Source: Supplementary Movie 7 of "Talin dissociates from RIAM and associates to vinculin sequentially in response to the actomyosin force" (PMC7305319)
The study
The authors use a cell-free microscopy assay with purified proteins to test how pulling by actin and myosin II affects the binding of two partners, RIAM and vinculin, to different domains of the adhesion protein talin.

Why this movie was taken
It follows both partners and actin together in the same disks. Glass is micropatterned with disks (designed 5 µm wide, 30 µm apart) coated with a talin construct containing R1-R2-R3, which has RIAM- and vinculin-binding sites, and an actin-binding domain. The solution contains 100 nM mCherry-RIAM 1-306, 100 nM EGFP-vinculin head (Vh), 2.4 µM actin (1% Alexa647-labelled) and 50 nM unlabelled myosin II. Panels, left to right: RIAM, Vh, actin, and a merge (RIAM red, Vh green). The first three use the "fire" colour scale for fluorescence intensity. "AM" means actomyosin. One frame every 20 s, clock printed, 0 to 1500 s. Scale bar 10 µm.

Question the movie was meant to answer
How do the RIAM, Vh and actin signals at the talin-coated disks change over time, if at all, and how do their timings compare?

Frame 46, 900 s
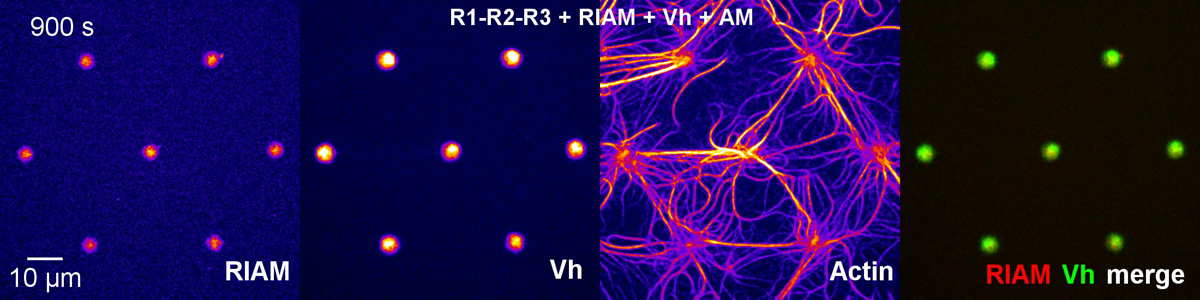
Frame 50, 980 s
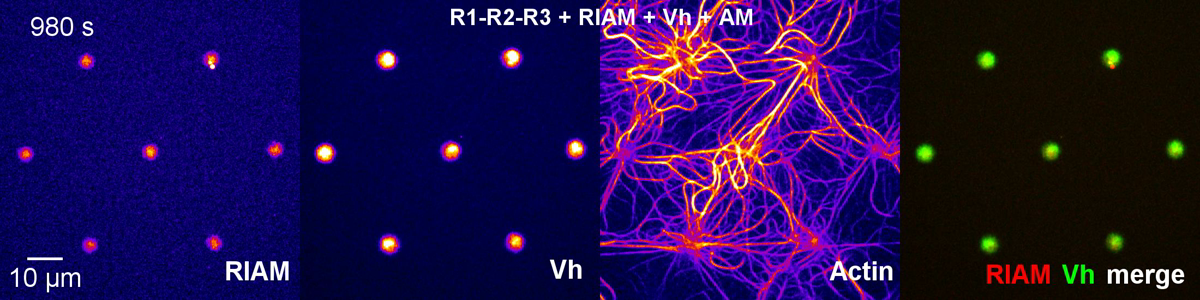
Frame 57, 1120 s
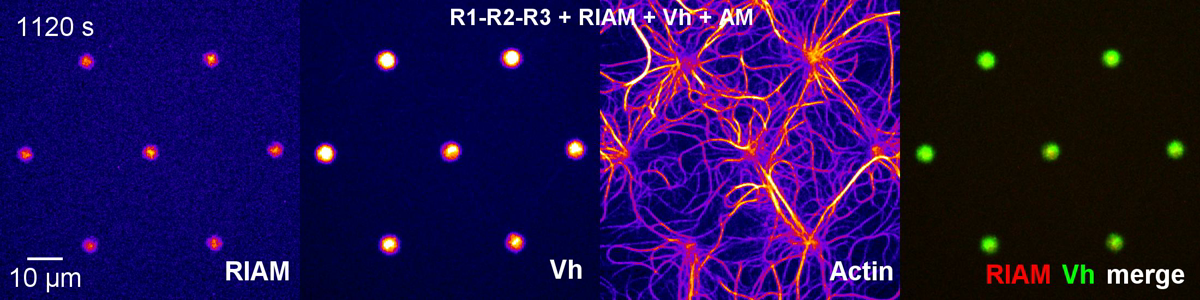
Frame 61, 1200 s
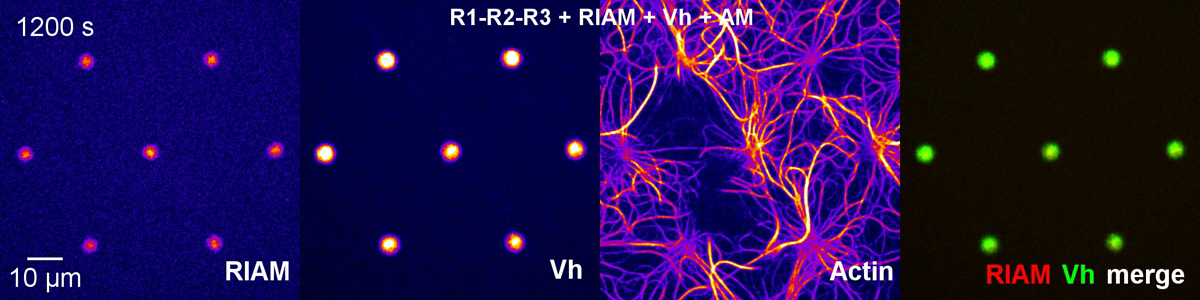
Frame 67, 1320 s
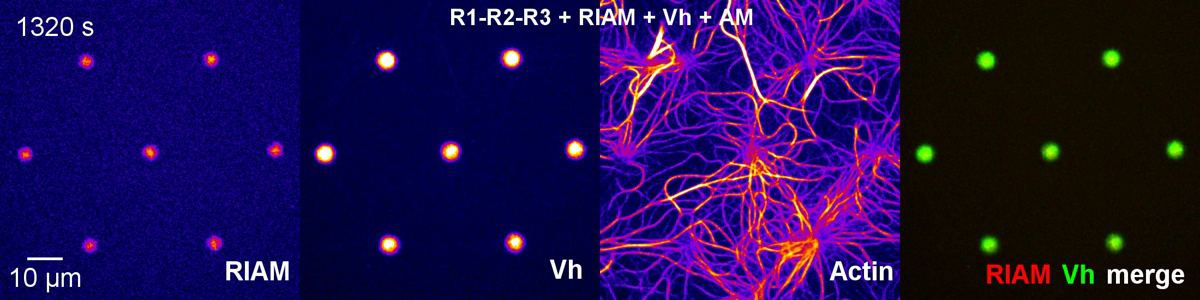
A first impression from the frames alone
Vinculin occupancy of talin shows memory: no visible Vh loss when the actin network locally collapses. Seen: taut-looking bundles at the upper-left disk crumple within one 20 s frame, and later the mesh beside the central disk is replaced by a nearly bare gap, yet Vh stays level or rises and RIAM does not return. Known: bound vinculin head can block talin refolding under single-molecule stretching. Inference: the RIAM-to-vinculin switch may be hysteretic at the ensemble level, needing force to be set but little force to be kept. Residual filaments still on the disks, or quick reloading within 20-40 s, could explain the same result.

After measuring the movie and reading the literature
Vinculin stays on when nearby actin cables buckle
In the two events where contractile actin buckles or clears beside a talin-coated spot, the bound vinculin fragment shows no lasting loss, but actin on the spots themselves did not fall, so the movie does not test memory, and slow release of this fragment is already known.

The missing test comes first: this movie never shows talin losing its load. No force is measured, and in both named events (2 of 2) actin on the disk went up, 103 to 141 and 92 to 112, while the crumpling or bare area lay beside it. Removing actin or stopping myosin cannot be done from the movie, and the authors told reviewers that adding blebbistatin midway washes the network away. So "memory" is neither supported nor refuted here.

What is seen is real. In both events the bound vinculin head (Vh) shows no lasting loss in unsaturated pixels, and RIAM does not return. One brief 2.8% dip at the upper-left disk lies within noise. The method finds 99% of injected 5% dips but half of 2% dips.

The same movie holds better cases. In 27 abrupt drops of on-disk actin, Vh fell in 4, never by more than 2%; the difference from other frames, by disk, is +0.18% (SE 0.52), and 4 of 7 disks are slightly negative. RIAM rose in 10 of 27. Over the last third, actin fell 24-62% in 7 of 7 disks and Vh rose 23-49% in 7 of 7, but actin stayed well above its starting level in all. In other movies the slow pattern is clear only in Movie 1 (2 of 4 disks); Movie 2 has none above 25% and Movie 8 is limited by saturation. Sharp drops cannot be tested there.

RIAM's absence is no evidence for vinculin memory: in Movie 4, without Vh, it also stays off in 5 of 5 disks losing at least 25% of actin.

The expected cause is ordinary. The talin-binding vinculin domain has a reported off-rate of 6.8e-6 per second (PMC10354202), about 0.01% per frame; using it here is inference. In cells, active or tail-less vinculin stays after myosin inhibition while full-length vinculin leaves (PMC3580286). The source states that Vh leaves slowly after force release, and its Supplementary Fig. 5b plots actin falling while Vh rises in 54 disks, which I had missed in my first draft.

Commitment: about 80% that local collapse with actin still on the disk, plus a very slow off-rate, explains the images. What remains new is only an event count in one movie. Untested: the force, the off-rate in this assay, and full-length vinculin.

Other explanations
A. Residual filaments keep talin loaded, so nothing is released. Well supported: on-disk actin rises in 2 of 2 named events and never clears in 7 of 7 disks. Part of the best explanation; sufficient alone, about 45%.
B. Ensemble memory (Vh kept with little force) shown by these events. Plausible and known elsewhere, but unloading is not shown; about 10% that these events show it.
C. Dips hidden by display saturation: below 5% for dips above 3%; smaller dips not excluded.
D. Quick release and reloading within 20-40 s: below 5% for this slow-leaving head, not excludable below 20 s.
E. RIAM stays off because Vh blocks refolding: not needed. Without Vh (Movie 4) it also stays off; Fig. 4e loss curves are close, slightly lower with Vh. Part of the decline is not force: the no-actomyosin RIAM curve falls about 12% in 1200 s (Fig. 3e), similar to the late 8-15% fall here.
F. The late Vh rise is force-independent binding. Partly possible: Vh keeps rising without actomyosin in Movie 1, though it is near zero without actomyosin in Fig. 5d.
G. Late actin fall is bleaching: field mean stays 48-53 from frame 51, so redistribution is likelier.

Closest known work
Nearest: PMC7305319 (source, opened). Same assay; states slow Vh dissociation after force release and plots falling actin with rising Vh (Supp. Fig. 5b). Differs: no single collapses, no RIAM in that plot.
PMC3580286 (2013, opened at passages): after Y-27632, blebbistatin or cytochalasin D, active or tail-less vinculin (vin258, vin880, vinT12) stays in adhesions while full-length vinculin leaves. Same behaviour after real tension release; differs as cells.
PMC10354202 (2023, opened at passages): talin R3 in magnetic tweezers; D1 off-rate 6.8e-6 per s; full-length vinculin bound about 1 h at 8.5 pN. Differs: controlled force on single molecules, no RIAM or actomyosin.
PMC12757075 (2026, opened at passages): slow vinculin dissociation locks alpha-catenin extended; parallel case.
Refs 20 and 21 were not available as open text (PMC3980218 tried); known only through the source.
Left as new: only event-by-event counts of Vh and RIAM around brief actin drops in one movie, which do not test the mechanism.

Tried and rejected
Display saturation (unsaturated pixels and merge show no lasting dip); duplicate frames (none, minimum difference 1.56); drift (UL and C centroids move about 1 px, frames 41-71); bleaching as cause of late actin fall (field mean flat); actin-drop to Vh-change link (none found); RIAM non-return as proof of vinculin memory (Movie 4). Central-disk Vh falls about 119->115 over frames 48-54 while on-disk actin is high, opposite to a force-loss dip; then rises +5.6% in one frame as actin drops 32%. This is unexplained and from one disk. My first draft said the late decoupling is not plotted: wrong, Supplementary Fig. 5b plots it. It also said the slow form repeats in 3 of 3 movies: narrowed to 1 of 3 clear. Searches for the lab's earlier reversal paper found no open copy.

